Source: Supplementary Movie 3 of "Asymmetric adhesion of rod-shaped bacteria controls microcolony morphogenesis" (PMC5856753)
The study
The authors ask how attachment to a surface and cell elongation together shape the small colonies formed by rod-shaped bacteria (Escherichia coli and Pseudomonas aeruginosa). They use time-lapse imaging, laser ablation of single cells, force microscopy and simulations.

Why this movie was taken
It belongs to the single-cell experiments, in which isolated bacteria are followed so that neighbours do not push on them. For each cell, the movement of its centre is compared with its increase in length. E. coli are confined between an agarose pad made with LB medium and a glass coverslip and imaged in phase contrast, with no fluorescent marker; the caption does not name the strain. The single panel has three bacteria with drawn arrows (blue, orange, red) that show each cell's initial position; the colours are overlays. The printed clock runs from 0 to 44 min over 23 frames, about 2 min per frame, although the caption says 3 min. Scale bar 5 µm.

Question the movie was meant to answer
As an isolated bacterium grows through its first cell cycle, how, if at all, does its position change relative to where it started?

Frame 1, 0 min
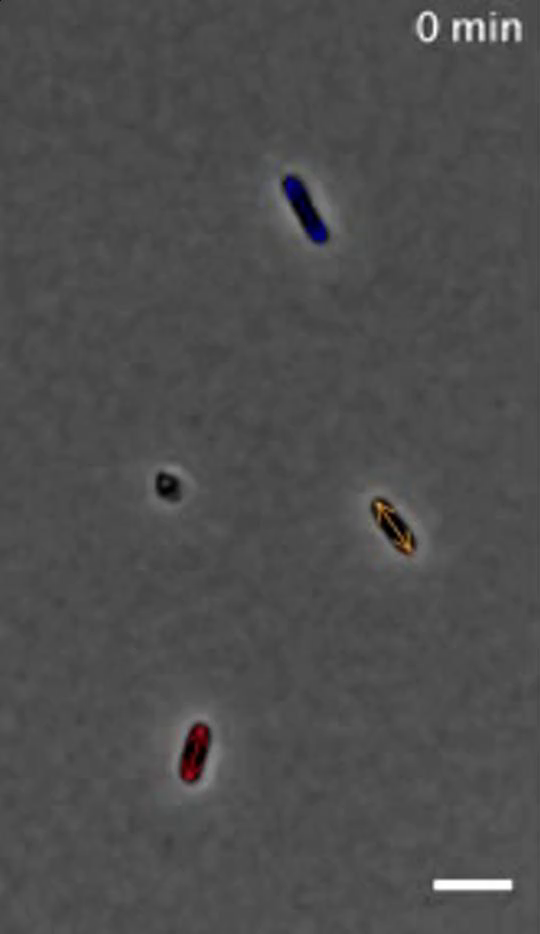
Three isolated *E. coli* rods lie flat between nutrient-rich LB agarose and glass. The two shorter ones, about 4 µm long and with no waist, are probably newborn or early in their cycle. The longest, about 5 µm, is already roughly a tenth narrower at mid-cell than on either side, so it may be further along and just starting to constrict. They are dark because their dense cytoplasm shifts the phase of light. About 20 µm separates neighbours, so no cell can push another. A small, round dark body nearby has no rod shape; it could be debris, a damaged cell or a rod standing on end.

In *E. coli*, the MreB-guided elongation machinery inserts peptidoglycan at many sites along the side wall, while the poles stay largely inert; turgor keeps the envelope stretched, and width stays nearly constant. Growth inserted along the cylinder would by itself drive both poles outward equally and leave the centre in place. Adhesion can break that symmetry: if adhesins or surface polymers hold one pole more firmly, the freer pole should advance and the centre should shift along the long axis. Old poles, having had longer to accumulate adhesive material, are plausible anchors, but pole age cannot be read here.

The arrows still span each cell from pole to pole, giving the reference for later displacement. Nothing yet reveals growth rate, anchoring or swimming.

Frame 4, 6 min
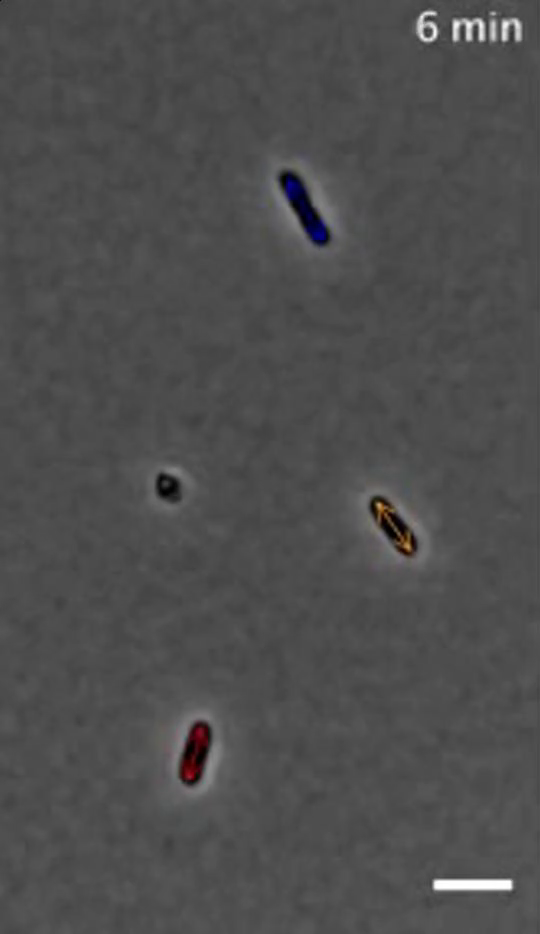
All three bacteria have begun to elongate, and at a similar relative rate: about 0.4 µm in the longest and 0.3 to 0.4 µm in each shorter cell, or roughly 8 to 9% of length in 6 min. Growth in proportion to length is what wall insertion along the whole cylinder would give, and width and orientation hold as turgor stretches the new wall.

The longest cell's growth already looks unequal at its two poles. The pole facing away from the other two bacteria has moved about 0.3 µm past its arrow, the opposite pole about 0.15 µm. Side-wall growth alone would move both equally, so the slower pole may be held more firmly, letting growth push the rest of the cell away from it. A small drift of the whole cell added to symmetric growth would look the same at this scale.

In the two shorter cells both poles advance by a similar 0.1 to 0.2 µm, so their centres have not measurably moved; either both ends are held alike or the difference is still too small to see. No cell swims or swivels, so all are restrained by adhesion, the agarose or both. The round body shows no growth.

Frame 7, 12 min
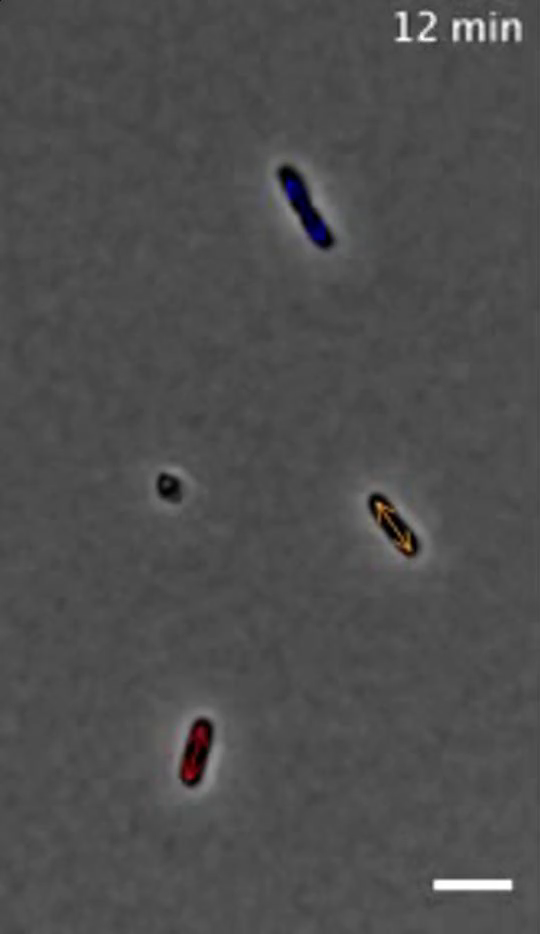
All three bacteria are now elongating as rods. The two shorter cells each add roughly 0.3 µm and the longest about 0.65 µm. That is about 12% of the longest cell's length against 7 to 8% in the others, so its larger side wall alone does not explain its faster growth. In both shorter cells most of the gain appears at one pole, the end nearer the round body, which moves about 0.2 µm while the other moves about 0.1 µm. Their centres therefore begin to shift along their long axes, by less than 0.1 µm so far. The round body stays in place, arguing against field drift, so the quieter poles may be held more firmly, although these offsets are very small.

The longest cell now advances at both poles, with only a slight bias; this weakens my earlier suggestion that one of its poles was held much more firmly. Anchoring could be near its middle or similar at both ends. Its mid-cell has narrowed further, to about 1.1 µm against 1.35 µm beside it, so it is constricting, presumably because FtsZ-directed septal synthesis has begun. A cell this close to division is adding wall at the septum as well as along its sides, which may be part of why it lengthens faster.

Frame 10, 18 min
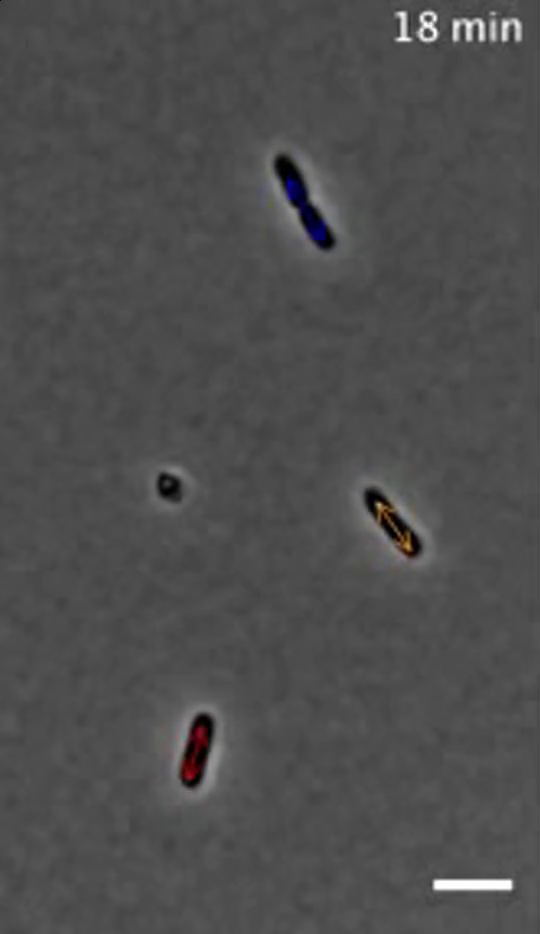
All three bacteria keep elongating, and each now grows mostly away from one nearly stationary pole, so its centre moves along its long axis. The longest cell gains about 0.8 µm, almost all at the pole facing away from the other bacteria. This restores the first suggestion of an anchored pole and weakens the later one of near-equal advance. In the two shorter cells, the poles already leading advance by a further 0.3 to 0.4 µm, and the quiet poles by less than 0.1 µm.

With side-wall growth, a fixed pole should shift the centre by half the added length; these centres shift by about a third to two fifths of it, so the quiet poles yield a little. Stronger polar adhesion could explain this. All three leading poles face a similar direction, so slight pad shear remains possible, although the round body stays put.

The longest cell's waist is now unmistakably deeper, about 0.95 µm against 1.35 µm beside it: it is constricting, presumably as FtsZ-organised synthesis builds septal wall. Its halves remain joined and aligned, so separation is not yet visible.

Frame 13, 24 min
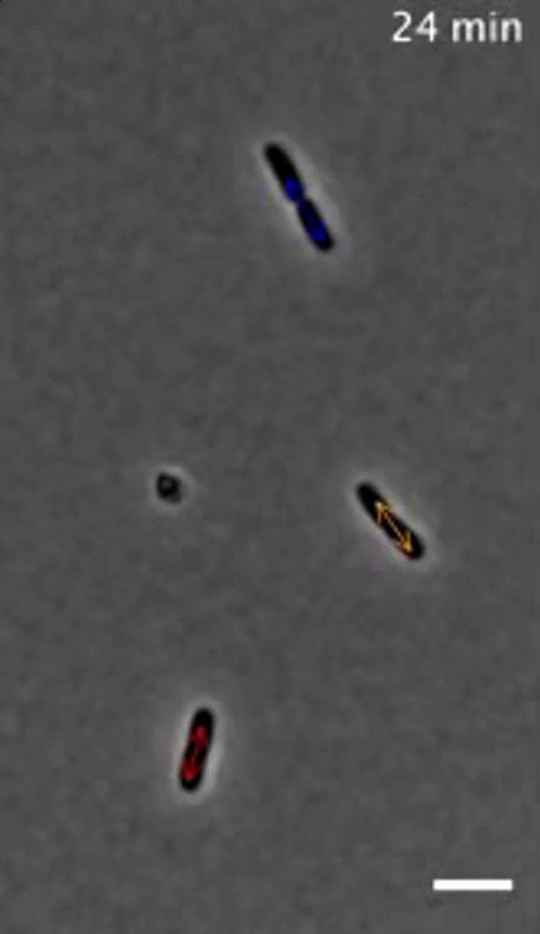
All three bacteria keep lengthening at similar relative rates, about 11 to 14% in 6 min (roughly 1 µm in the longest, 0.7 µm in the middle cell and 0.55 µm in the third), as expected if wall synthesis scales with cell size. The longest cell's far pole advances about 0.95 µm while the other stays within about 0.1 µm, so its centre again moves by nearly half the gain.

Its constriction now serves as an internal landmark: the waist shifts about 0.4 to 0.5 µm away from the quiet pole and both halves lengthen by the same 0.5 µm. This fits side-wall growth pushing outward from an attached pole and argues against growth concentrated at the leading tip. The waist looks tighter, but the halves remain joined and aligned.

Both shorter cells now extend at both ends. The middle cell's leading pole gains about 0.5 µm and its other pole 0.2 µm; in the cell farthest from the constricting one the advances are about 0.35 and 0.2 µm. Their quieter poles are thus no longer nearly stationary, and their hold is probably weaker, or more even between the ends, than in the longest cell. The immobile round body still argues against whole-field drift.

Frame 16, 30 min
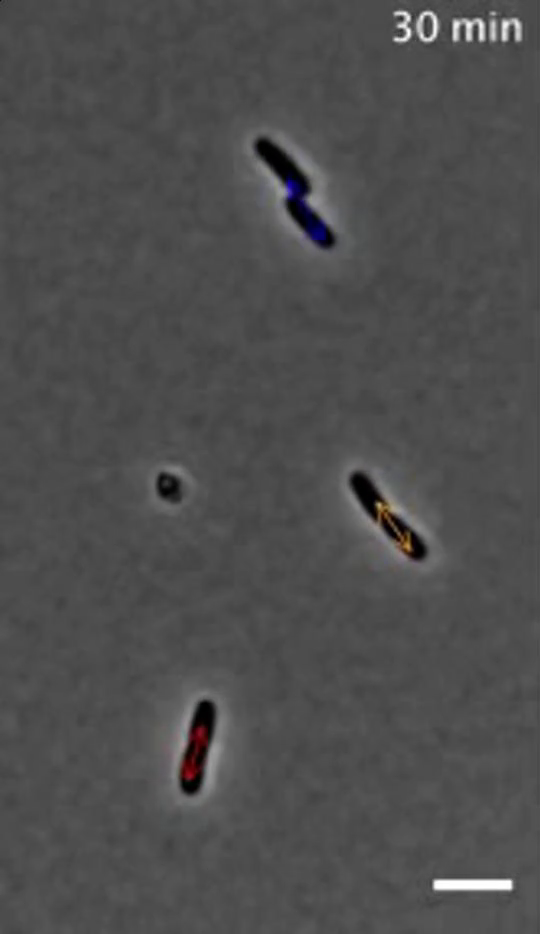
The longest cell appears to finish dividing: its daughters no longer line up but slip past each other at their new poles. The junction kinks slightly by 26 min, is plainly offset by 28 and wider by 30, as both daughters tilt about 10 to 15° the same way. A rigid shared septum should not allow this, so amidases have probably cut most of the septal peptidoglycan, although a remaining tether cannot be excluded. The daughters keep elongating, by about 1.1 µm together, but their outer poles separate only about 0.6 µm, and from 28 min not at all. If adhesion or friction holds the old poles, growth would compress the weak junction until it buckles. The far pole is therefore probably not free, only less firmly held than the other.

The middle cell gains about 1 µm, mostly at its leading pole, and is narrowing at mid-cell, with the notch deeper on one side. Its two halves also start to bend relative to each other, by about 12° at 30 min, as a rod would if growth pushed against resistance at both ends. The cell farthest from the daughters gains about 0.8 µm, still at both ends but roughly 2.5:1, so its centre shifts less than the middle cell's.

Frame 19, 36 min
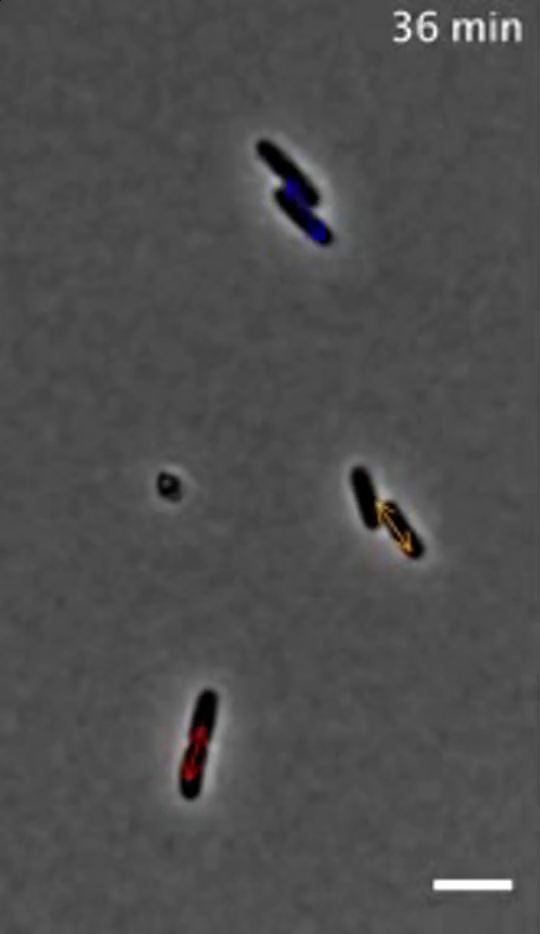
The middle cell divides abruptly, and both completed divisions suggest that sister cells are held at their outer ends while growing toward each other. The middle cell stays joined but bows progressively at its waist, from about 12° to nearly 20° by 34 min; by 36 min its daughters lie side by side at their new poles, overlapping by about 1 µm, each rotated a further 10 to 15°. This snap within one 2-min interval fits growth compressing and bending a septum until its last wall links fail, presumably cut by amidases. The outer poles draw about 0.7 µm closer, so the restraint yields somewhat.

The first pair continues more slowly: its new poles slide past each other to overlap by about 2.4 µm. Its outer poles draw about 0.3 µm closer by 32 min and then barely move. Adhesion at the old poles is a likely restraint, but pad friction along the cell bodies could also contribute.

The third cell, still undivided, now shows a waist. It gains about 1 µm, still biased roughly 2:1 toward its leading pole, so its centre keeps shifting.

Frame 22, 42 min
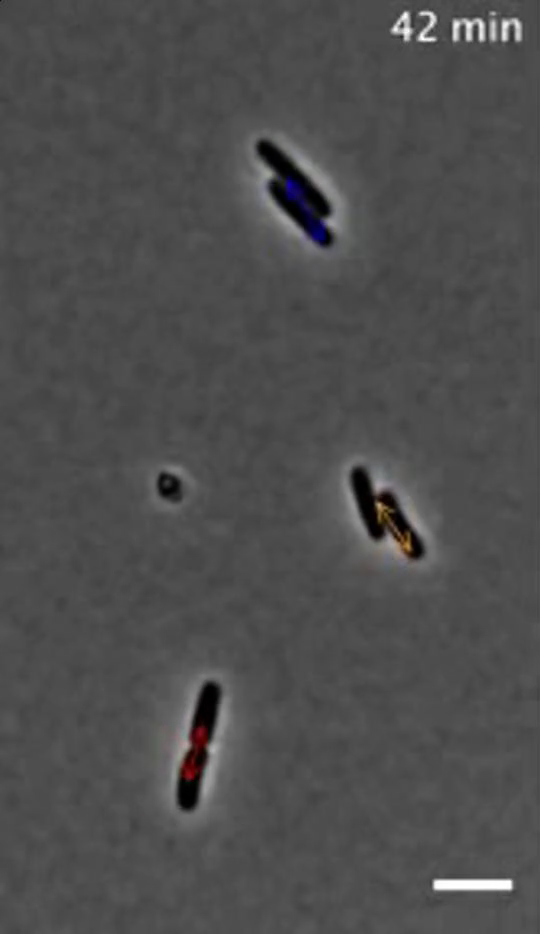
Each separated daughter now grows away from its own old pole, the clearest sign yet of polar attachment. In both sister pairs the outer poles, all older than the just-formed septal poles, stay within about 0.1 µm, while the new poles advance steadily by about 0.7 to 1 µm in the first pair and 0.7 µm in the second. Sister overlap therefore rises to about 4 and 2.6 µm, lining the sisters up side by side. Even friction along each body would keep each daughter's centre in place and push its old pole outward by half the gain, some 0.35 to 0.5 µm; the old poles do not move outward, so adhesin-rich old poles are a likely anchor. Sisters rubbing past each other would, if anything, push the old poles outward too. An easier path for the new poles, through gel the mother cell had already opened, remains another possible reason for growing inward.

The third cell's waist deepens, but its halves remain joined and aligned. It gains about 1.3 µm, now slightly more at the formerly quieter pole (0.7 against 0.55 µm), so the 2:1 bias I described has not persisted. Its hold is probably similar at both ends, or nearer the middle, and its centre no longer shifts further the original way.

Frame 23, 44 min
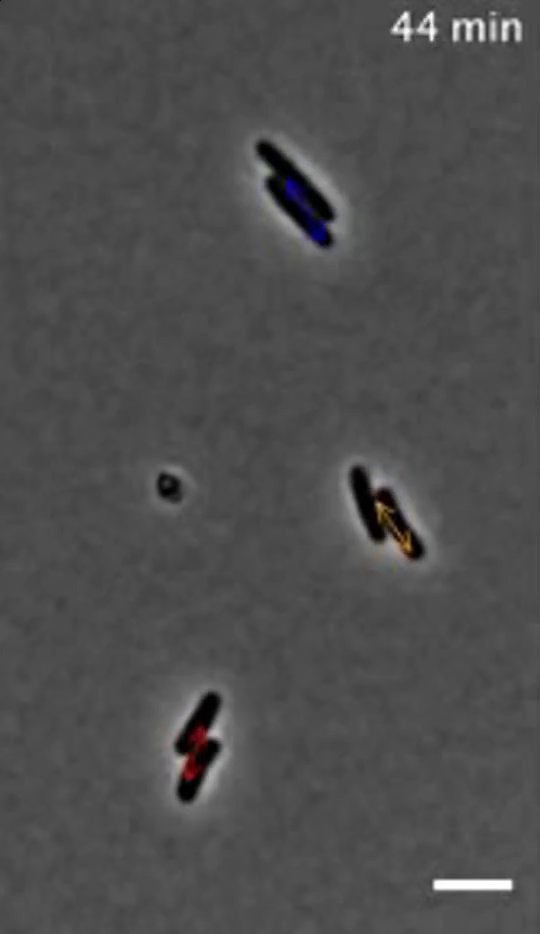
The third cell divides within this 2-min interval, so all three founders have now completed a division. Its halves were still joined and aligned at 42 min; by 44 min its daughters have slipped past each other at their new poles, overlapping by nearly 2 µm, each rotated about 15° the same way. As with the middle cell, growth pressing against resisting outer ends probably buckled the septum once amidases had weakened it, although this cell stayed straight until the break, whereas the middle cell bowed first.

The outer poles spring inward by about 0.65 and 0.5 µm, as expected if compression stored along the rod is suddenly released. They therefore yield, so adhesion is probably compliant, and their similar retraction fits a similar hold at both ends. This founder's midpoint stays within about 0.5 µm of its start despite roughly doubling in length, whereas the other two shifted further along their axes before dividing.

The earlier sister pairs keep sliding, their overlap growing by about 0.7 and 0.4 µm, with old poles nearly fixed.

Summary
Isolated *E. coli* grow by turgor-stretched expansion of the side wall, known from other work to be built at many sites along the cylinder while the poles stay largely inert. Where growth carries the cell centre then depends on how firmly each end is held. From 0 to 24 min the longest founder grew from about 5 to 8 µm, its far pole advancing about 2.4 µm and its other pole only about 0.6 µm. The middle and third cells also grew unequally at their poles, but less strongly. The longest cell was already slightly narrowed at the start and clearly constricting by 12 min, so it began later in its cycle than the other two. Its daughters buckled apart at about 28 to 30 min, the middle cell's between 34 and 36 min after bowing for several minutes, and the third's between 42 and 44 min. In the two earlier pairs the sisters then slid side by side, new poles advancing while old poles stayed nearly fixed, as adhesion at the old poles would predict. Even friction would instead have pushed the old poles outward.

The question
As each bacterium elongates, its centre moves along its long axis, because one pole advances more than the other; no cell swims. The amount varies. The longest centre moved about 0.9 µm by 24 min, against 1.5 µm expected for a perfectly fixed pole, so even its quiet pole yields. The middle cell moved about 0.4 µm by 24 min and 0.9 µm by division, again about half the fixed-pole value; the third shifted about 0.6 µm by 36 min, then stopped. The movie answers the question clearly for displacement (0, 12, 24 and 36 min) but only partly for cause. The movie's own caption attributes it to asymmetric adhesion, and the fixed old poles of the daughters support that. Yet all the founders' leading poles face similarly and adhesion was not measured here, so pad shear, or easier growth into gel already opened, remains possible.

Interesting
First, the third cell's daughters buckled as their outer poles retracted 0.5 to 0.65 µm each; the middle cell's outer poles also drew about 0.7 µm together. Growth may store compression between compliant anchors. In the same paper's one-second movie of a division (Supplementary Movie 5), the outer poles hold still and then retract about 0.5 and 0.7 µm within a minute or so as the daughters slip, so the recoil is fast compared with growth. I am moderately confident; other explanations include bending at the loosened septum alone. Adhesin mutants and laser cutting before division would test this.

Second, the third cell's polar bias, about 2:1 or more from 24 to 36 min, faded by 42 min. Its attachments may change strength or location within one cycle. Confidence is low from one cell; tracking fluorescent adhesins alongside fiducial marks on the wall would test it.

Third, all three founders' lineages grow faster later: projected area rises by about 1.1 to 1.7% per minute over the first 12 min but 2.0 to 2.4% between 24 and 36 min. They may be recovering from mounting or adapting to fresh LB. *E. coli* elongation rate is also reported to rise through each cell cycle [PMC11996336], but the longest cell's daughters keep the faster rate after division, which favours a lasting recovery. Confidence is low to moderate, since small size errors matter early. Comparing pre-equilibrated cells and later generations on the same pad would test it.

